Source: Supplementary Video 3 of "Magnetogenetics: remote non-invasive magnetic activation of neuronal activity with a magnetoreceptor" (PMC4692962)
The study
The authors express a pigeon homologue of the iron-sulfur cluster assembly protein Isca1, which they call MAR and propose as a magnetoreceptor, in HEK-293 cells, cultured rat hippocampal neurons and C. elegans, and test what an external magnetic field of about a millitesla does to them.

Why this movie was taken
It belongs to the calcium imaging of primary rat hippocampal neurons in Tyrode's solution. By file order, these are neurons given MAR and the calcium indicator GCaMP6s by viral infection rather than transfection; the file itself has no caption or label saying so. A single panel shows a colour map of relative GCaMP6s fluorescence change (ΔF/F0), from dark blue (0) to dark red (1); warmer colours mean a larger rise over baseline, taken as higher calcium. Imaging used an upright microscope with a 40x water immersion objective. The white bar is a scale bar of unstated length. Frame interval, real duration and times of field application are not given.

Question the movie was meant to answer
Does GCaMP6s fluorescence in these neurons change over time when an external magnetic field is applied, and if so where and in what pattern?

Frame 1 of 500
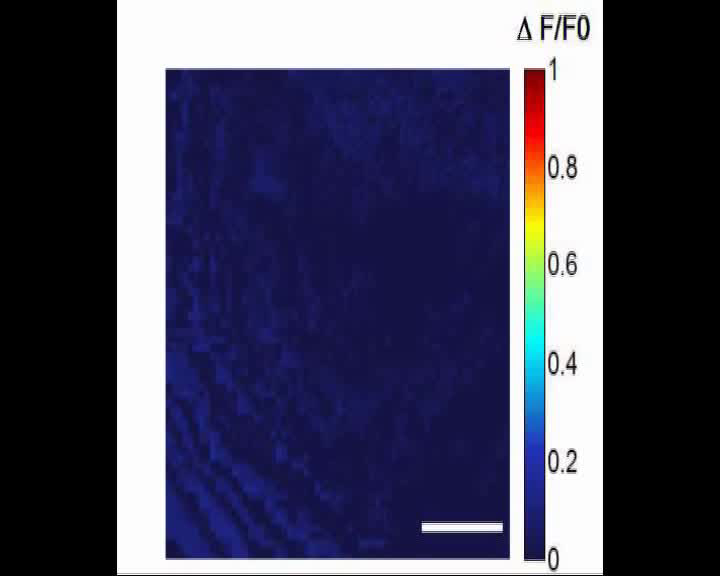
These are rat hippocampal neurons in culture, probably infected with virus so that they make both MAR, the pigeon Isca1 homologue, and the calcium indicator GCaMP6s. A resting neuron keeps cytosolic calcium near 100 nM by pumping it out of the cell and into the ER. When it fires, voltage-gated channels, and NMDA receptors at active synapses, let calcium in; calcium-bound calmodulin in GCaMP6s then makes the indicator brighter. GCaMP6s is sensitive but decays over a second or more, so it blurs bursts of spikes into one slow transient. Such cultures often fire spontaneously, so a rise matters here only if it follows the field. The proposal being tested is that MAR turns a millitesla field into membrane depolarization; how an iron-sulfur protein could do this is unsettled.

At this moment the neurons show no calcium transient: ΔF/F0 sits near 0 almost everywhere, with only weak patches at roughly 0.1. Because the map shows change rather than brightness, quiet somata and neurites are hidden in it, and cells cannot be counted. The faint parallel bands in one corner could follow neurites, but their even, curved spacing fits slight movement or optical fringes better than calcium entry. Whether the field is on is not shown.

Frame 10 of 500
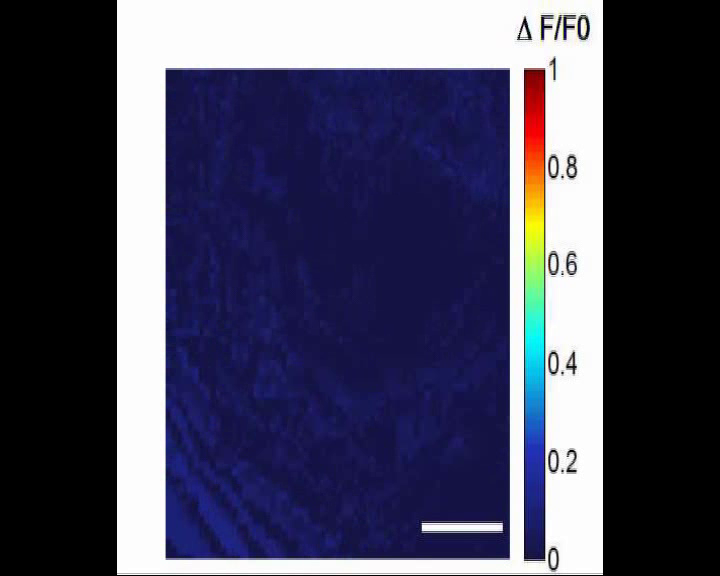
The neurons stay at rest: no soma or neurite produces a calcium transient, and ΔF/F0 remains near 0, with weak patches still around 0.1. GCaMP6s can report single action potentials in cultured neurons under good conditions, but spikes that add little fluorescence could still be lost at this scale, so the cells are probably silent or firing only sparsely. No synchronous network burst, which would have lit many somata and neurites together, occurs here. Without a frame interval, it is unclear how long this quiet lasts.

The parallel bands in the corner thin and break up along their inner edge by the current frame, while their spacing stays similar. Calcium entering neurites would brighten fixed processes and then decay, so this strengthens the reading of fringes or slight movement. If the field is still off, this stretch serves as the baseline for any later rise, but the frames do not show its state.

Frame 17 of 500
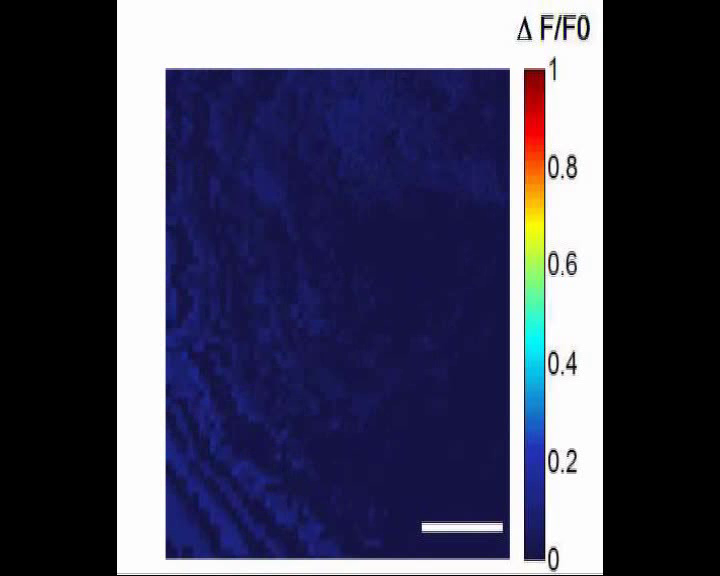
The neurons remain at rest, with no soma or neurite producing a distinct calcium transient. ΔF/F0 rises slightly, to perhaps 0.1-0.15, across a broad area on the side with the bands, then largely falls back by the current frame. This haze has no cell outline and does not spread along any process, so it is probably background fluctuation from a small shift in focus or illumination. Weak activity in out-of-focus neurites could also give a diffuse signal, but a burst strong enough to engage many cells should have made somata and dendrites stand out, because their calcium channels and indicator are confined within their membranes.

The fluctuation sets a practical floor for this recording: a response to the field would need to exceed about 0.15, take the shape of cells and outlast these brief changes. Nothing here meets that test, and the field's state is still not shown.

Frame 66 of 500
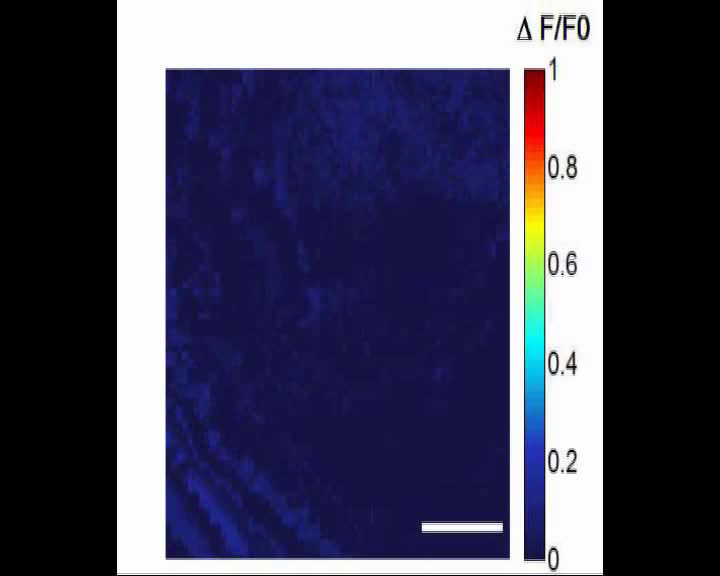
The neurons stay quiet through this longer stretch: no soma or dendrite rises above the roughly 0.15 floor, so neither a network burst nor a sustained calcium load develops. In active hippocampal cultures, recurrent glutamatergic excitation often recruits many cells at once. Here firing is probably sparse, or balanced by inhibition and by calcium pumps and exchangers that clear small entries before much indicator binds, though the map cannot tell these apart from silence.

A thin, broken, curved trace at about 0.1-0.15 becomes slightly clearer inward from the bands late in the interval. It could be a neurite with a little calcium entry, but it is no stronger than the background and no connected soma brightens, so slight movement of a process explains it equally well. The bands retreat toward their corner as a set, which again favours drifting fringes or movement over calcium in fixed neurites. No field response can be identified, and the field's state remains unknown.

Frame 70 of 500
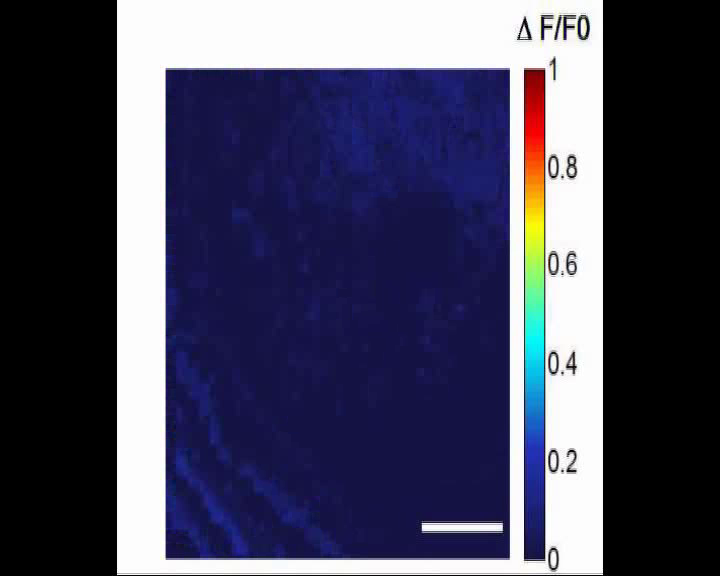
The neurons probably stay at rest: a diffuse rise sweeps over the half of the culture that includes the bands, but it is gone by the current frame and leaves no soma or dendrite active. It appears within one frame, reaching about 0.15-0.2 with a small spot near 0.25-0.3, while the far side reads 0. When it collapses, the far upper side regains about 0.1. A see-saw of this kind suggests a tilt in focus or illumination. Synchronous calcium entry would instead fill cell-shaped compartments, then fade slowly as calcium is pumped out and leaves GCaMP6s. Out-of-focus neuropil activity remains possible, since the frame interval is unknown.

The spot does not persist or extend along a process, so it is not evidence of a local synaptic calcium entry. The 0.15 floor I set earlier is too low: brief background swings reach about 0.2, and a convincing response must exceed that, follow cell outlines and last. Whether the field was switched here is not shown.

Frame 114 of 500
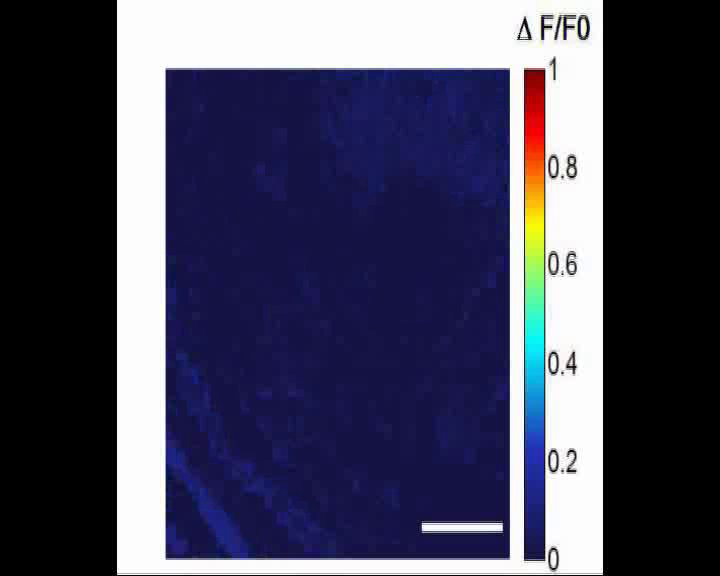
The neurons remain at rest, with no soma or dendrite carrying a calcium transient, and nothing exceeds the roughly 0.2 background limit. A diffuse area on the side away from the bands holds near 0.1, falls almost to 0 together with the bands, returns with them at roughly 0.1-0.15, then weakens by the current frame. Its recurrence in one place could reflect out-of-focus cells or neuropil with slightly raised calcium. However, calcium in separate neurites and cells would be unlikely to vanish and return in step with the bands, so a shared change in focus or illumination is more likely.

The bands become finer and more numerous, then return fewer and broader. Neurites fixed to the substrate would not rearrange this way, which strengthens the case for fringes or movement. When the bands and the far area dim together, the edge beside the scale bar gains a faint haze instead, so the see-saw probably swings along more than one axis. No response to the field can be identified, and its state is still not shown.

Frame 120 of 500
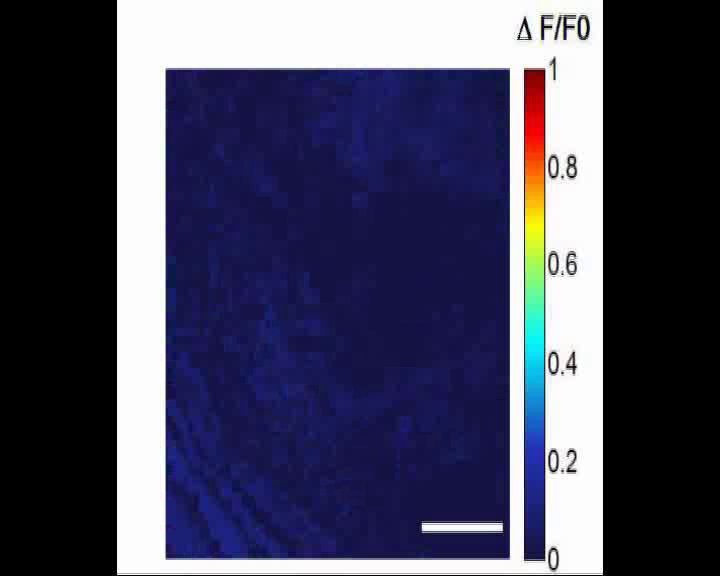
The neurons still show no clear calcium transient, although the map briefly picks out more structure than before. Midway through the interval the bands reach about 0.2, and a curved strip with an irregular, branching patch appears inward from them at about 0.1-0.15, while the far upper region falls to 0. By the current frame the strip and patch have faded into a diffuse haze near 0.1, the bands are finer and weaker, and the far region is back near 0.1.

The strip and patch could be neurites or a dendritic field with a small calcium entry. But they rise along with the bands and opposite to the far region, and no soma fills in, so movement or refocusing of processes that contain GCaMP6s is more likely. Such shifts brighten one edge of a process, while the matching loss is hidden because the scale stops at 0. The swing stays within the roughly 0.2 background limit, so no field response can be identified.

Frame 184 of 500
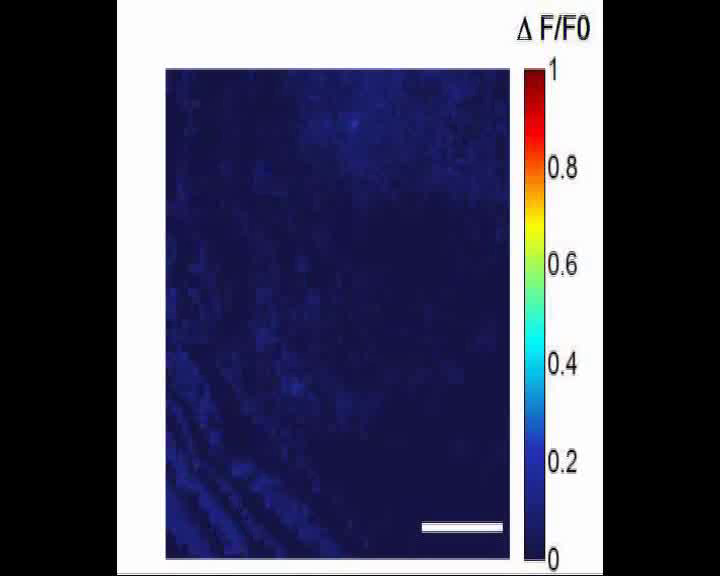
The neurons remain without a clear calcium transient through this longer interval: nothing clearly exceeds the roughly 0.2 background limit, and no soma or dendrite fills in. The far upper region stays faintly raised, and later a small spot of about 0.2-0.25 holds the same position within it. Toward the end a second faint spot appears inward from the bands and settles at about 0.15. Fixed spots are more compatible with real cell structures than the shifting bands are, so slightly raised calcium in small compartments is possible. But neither spreads along a process or rises and decays like a GCaMP6s transient, so a slow drift in focus or baseline explains them as well.

The bands strengthen to about 0.2 midway, then weaken and re-space, while the far region stays raised. The opposite swing seen earlier is therefore not a consistent relationship, and more than one source of drift may be involved. No field response can be identified, and the field's state is still not shown.

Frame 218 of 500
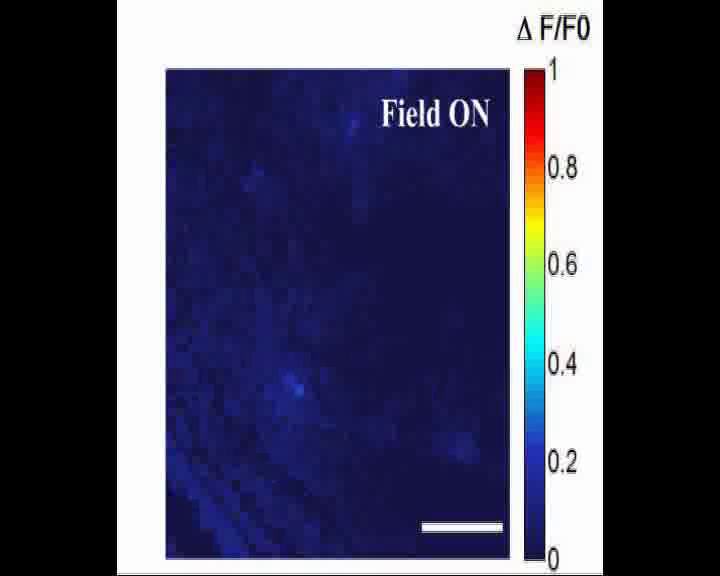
The neurons show no prompt, widespread calcium response as the field comes on, although one small site may be starting to gain calcium. "Field ON" appears at frame 201, so the earlier unlabelled stretch, whose field state I called unknown, was probably the field-off baseline. A strong drive acting directly on every MAR-expressing neuron might be expected to fill many somata and dendrites together; none fills here.

The clearest candidate is a compact spot inward from the bands. It stood near 0.15-0.2 before the label and reaches about 0.25 afterwards, with a faint halo. Because it stays in place while the bands soften and shift, it could be part of a soma or dendrite where calcium channels are opening. But much of its gain comes in one step just after the label, when the haze on that side and the fixed upper spot brighten by similar small fractions and a faint patch toward the scale bar, present before the label, nearly vanishes. The upper spot then weakens and the patch returns near 0.1. That pattern fits another see-saw in focus or illumination, so a field effect is not established.

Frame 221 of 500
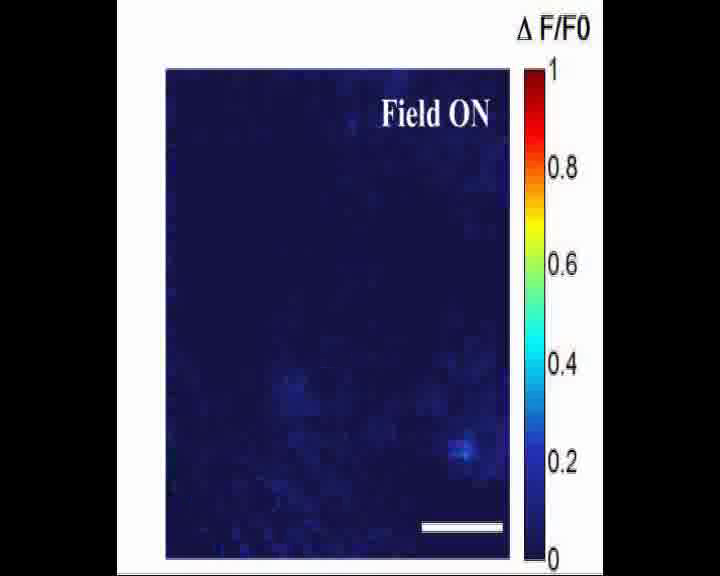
One small site beside the scale bar may now be gaining calcium, while the rest of the culture stays quiet under the field. The patch there, about 0.1 before, tightens into a core of roughly 0.3 with a faint surround, above the 0.2 background limit. Voltage-gated channels or NMDA receptors opening in part of one neuron could produce this; since no outline of a soma or dendrite is visible, the compartment cannot be named.

The site inward from the bands, which I called the clearest candidate, falls to about 0.1-0.15 as the bands and surrounding haze collapse together, so its earlier rise was probably partly background drift. The side with the scale bar gains slight haze at the same time, so a see-saw in focus or illumination could also lift the new spot. It rises well beyond that haze, which favours a local change, but it must persist or spread through a cell shape before activity, let alone a field effect, is convincing.

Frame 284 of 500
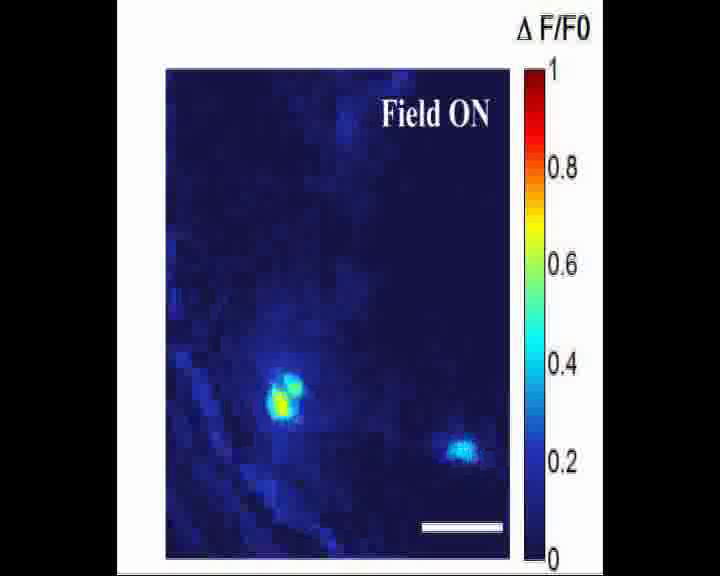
Two groups of cellular compartments are now gaining calcium under the field, the first rise here that meets the test I set. At the site inward from the bands, one lobe stays near 0.2-0.3, then a second appears beside it; both climb, the second overtaking to about 0.65 and the first reaching about 0.5. They could be two adjacent somata or parts of one neuron. The scale-bar site first dips below 0.2, then climbs more unevenly to about 0.4. My earlier view that the inward site's rise was mostly drift now looks wrong: it grows steadily while the bands come and go.

The pair's ramp, nearly continuous after one early dip, suggests calcium entry outpacing extrusion, probably from repeated firing or sustained depolarization; ER release could add to it. Roughly parallel rises suggest a shared drive, whether field, synaptic input or slow stress. Most of the culture stays quiet, and both sites were faintly raised before the label, so a field effect is plausible but unproven without a field-off reversal or MAR-free control.

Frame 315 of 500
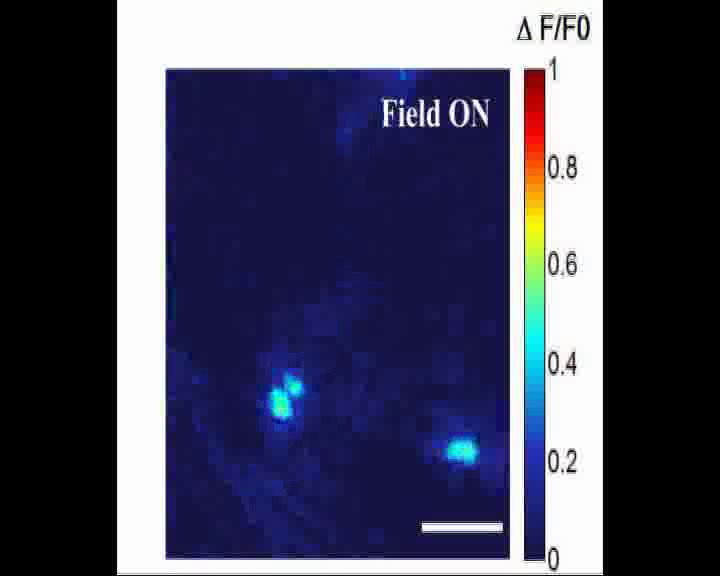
The active compartments hold their calcium rise under the field rather than continuing to climb. In the inward pair, the larger lobe levels off near 0.7 and the smaller near 0.55, while the scale-bar site slips to about 0.35. A plateau suggests that calcium entry, probably from continued firing or depolarization, is roughly balanced by pumps and exchangers; the indicator is not necessarily saturated. The fixed upper site and a spot at the upper edge meanwhile creep up to about 0.25-0.3, a possible slow start of calcium entry there.

Late in the interval the pair drops to about 0.5 as the surrounding haze and the upper site collapse, while the scale-bar site rises to about 0.45-0.5 with its own faint haze. Calcium clearance in one group and entry in another could do this, but a see-saw of roughly 10% in focus or illumination would shift bright cells by nearly these amounts, so I would not call it a decay. The divergence weakens my earlier shared-drive argument. The field stays on and most of the culture remains quiet, so any response is confined to few compartments.

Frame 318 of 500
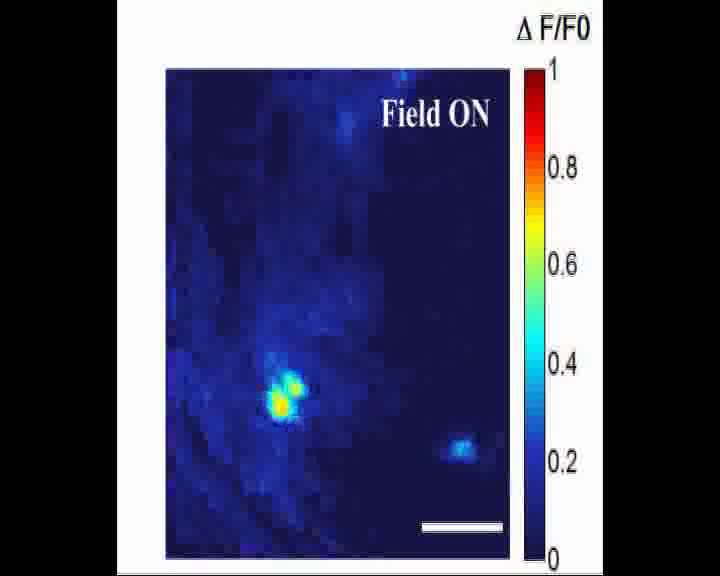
The active compartments are probably still holding their raised calcium under the field. After no change, the inward pair returns in a single step to about 0.7 and 0.6, almost its earlier plateau, while the scale-bar site falls to about 0.3. Haze of 0.1-0.15 returns around the pair and up that side as the scale-bar side drops to 0. This reverses the previous swing, so the pair's earlier drop was not lasting calcium clearance.

A shared gain of roughly 10-13% on one side and a similar loss on the other would account for all three sites, making a see-saw in focus or illumination likelier than opposite calcium fluxes. The earlier divergence therefore says little against a shared drive, though it does not support one. A faint extension at about 0.25 beside the pair could be a proximal dendrite, but it appears with the haze. Recruitment of other neurons is not evident.

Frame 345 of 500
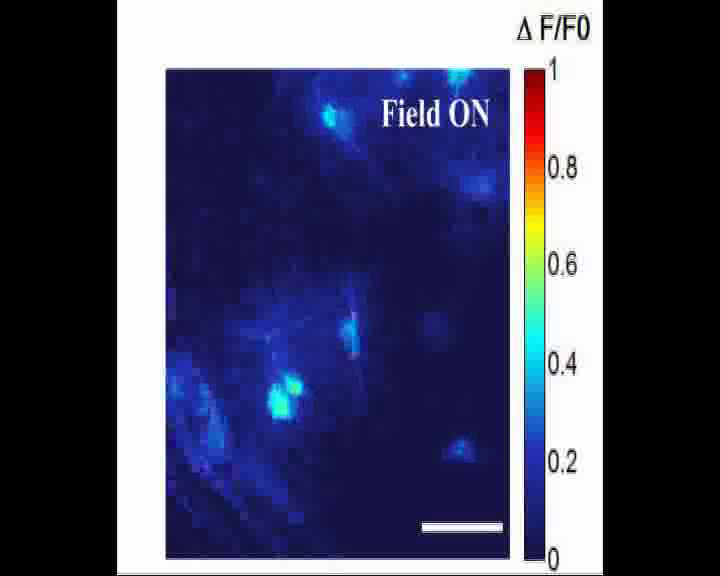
More neuronal compartments now gain calcium under the field, in staggered order. The faint upper site grows into two adjacent lobes, one near 0.4 and the other near 0.3, with thin extensions that could be neurites. A site at the upper edge follows at about 0.4, then a softer patch below the label. Last, a slender compartment between the upper site and the inward pair climbs to about 0.3-0.35, as elongated strips on the band side reach 0.25-0.3. My earlier finding of no recruitment no longer holds, and some band-side signal may come from neurites after all.

Meanwhile the inward pair sinks gradually to about 0.45-0.5. Unlike the earlier one-step swings, this could be pumps and exchangers beginning to outpace entry as firing slows. The staggered, delayed rises fit spreading synaptic activity or cells differing in threshold better than one prompt field-driven entry. A slow focus shift, bringing some cells in and the pair out, remains a serious alternative.

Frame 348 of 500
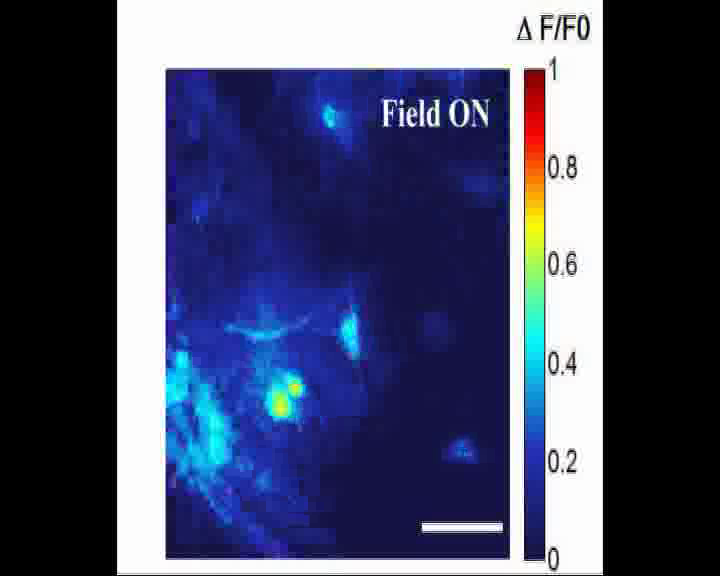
The neurons near the bands brighten together, but this is probably another sideways swing in illumination or focus rather than a burst of calcium entry. After no change at first, the inward pair jumps to about 0.6-0.65, the slender compartment to 0.4 and the band-side strips to about 0.45. A thin curved process above the pair, shaped like a neurite, stands out near 0.35. At the same time the upper-edge site collapses from 0.4 to about 0.25 and the patch below the label halves, while the scale-bar site barely changes.

The cells change in proportion to their surroundings: a smooth gain running from about +14% beside the bands to -12% at the upper edge accounts for nearly all of it and would leave the pair near 0.5, the upper-edge site near 0.4 and the process near 0.25, as before. The process was already faintly visible, so extra gain is enough to make it stand out without new calcium. The slender compartment and a faint third lobe beside the pair gain slightly more than this and may be admitting calcium.

The pair's rebound weakens my clearance reading. The field remains on, so this step is not tied to switching it.

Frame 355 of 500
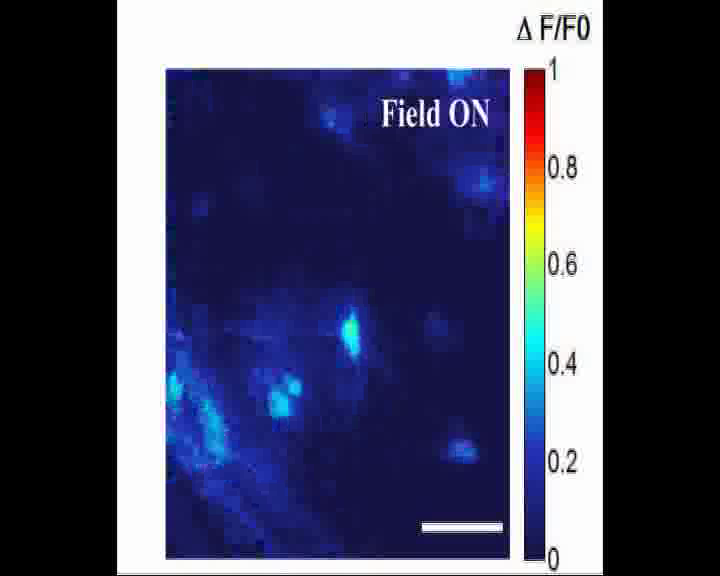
The slender compartment now gives the best evidence for local calcium entry under the field, because it goes its own way. It climbs from about 0.4 to 0.5 and holds there as neighbouring structures dim, so channels in that cell are probably still admitting calcium. Its own surroundings dim by about 5% in that step, so it does not simply sit at the still point of the swing.

The inward pair first eases to about 0.55 while the band-side strips rise to about 0.5. Such opposite changes in neighbours fit separate calcium histories or a small focus shift better than uniform brightness drift. Then, in one step, the pair falls to about 0.35-0.4, the strips to 0.3-0.35 and the upper site to about 0.25; the curved process nearly vanishes. These are similar fractional losses, roughly 11%, while the upper-edge site and the patch below the label recover to about 0.25-0.35. Synchronized clearance is therefore less likely than another see-saw. The field is still on, so this drop is no field-off reversal.

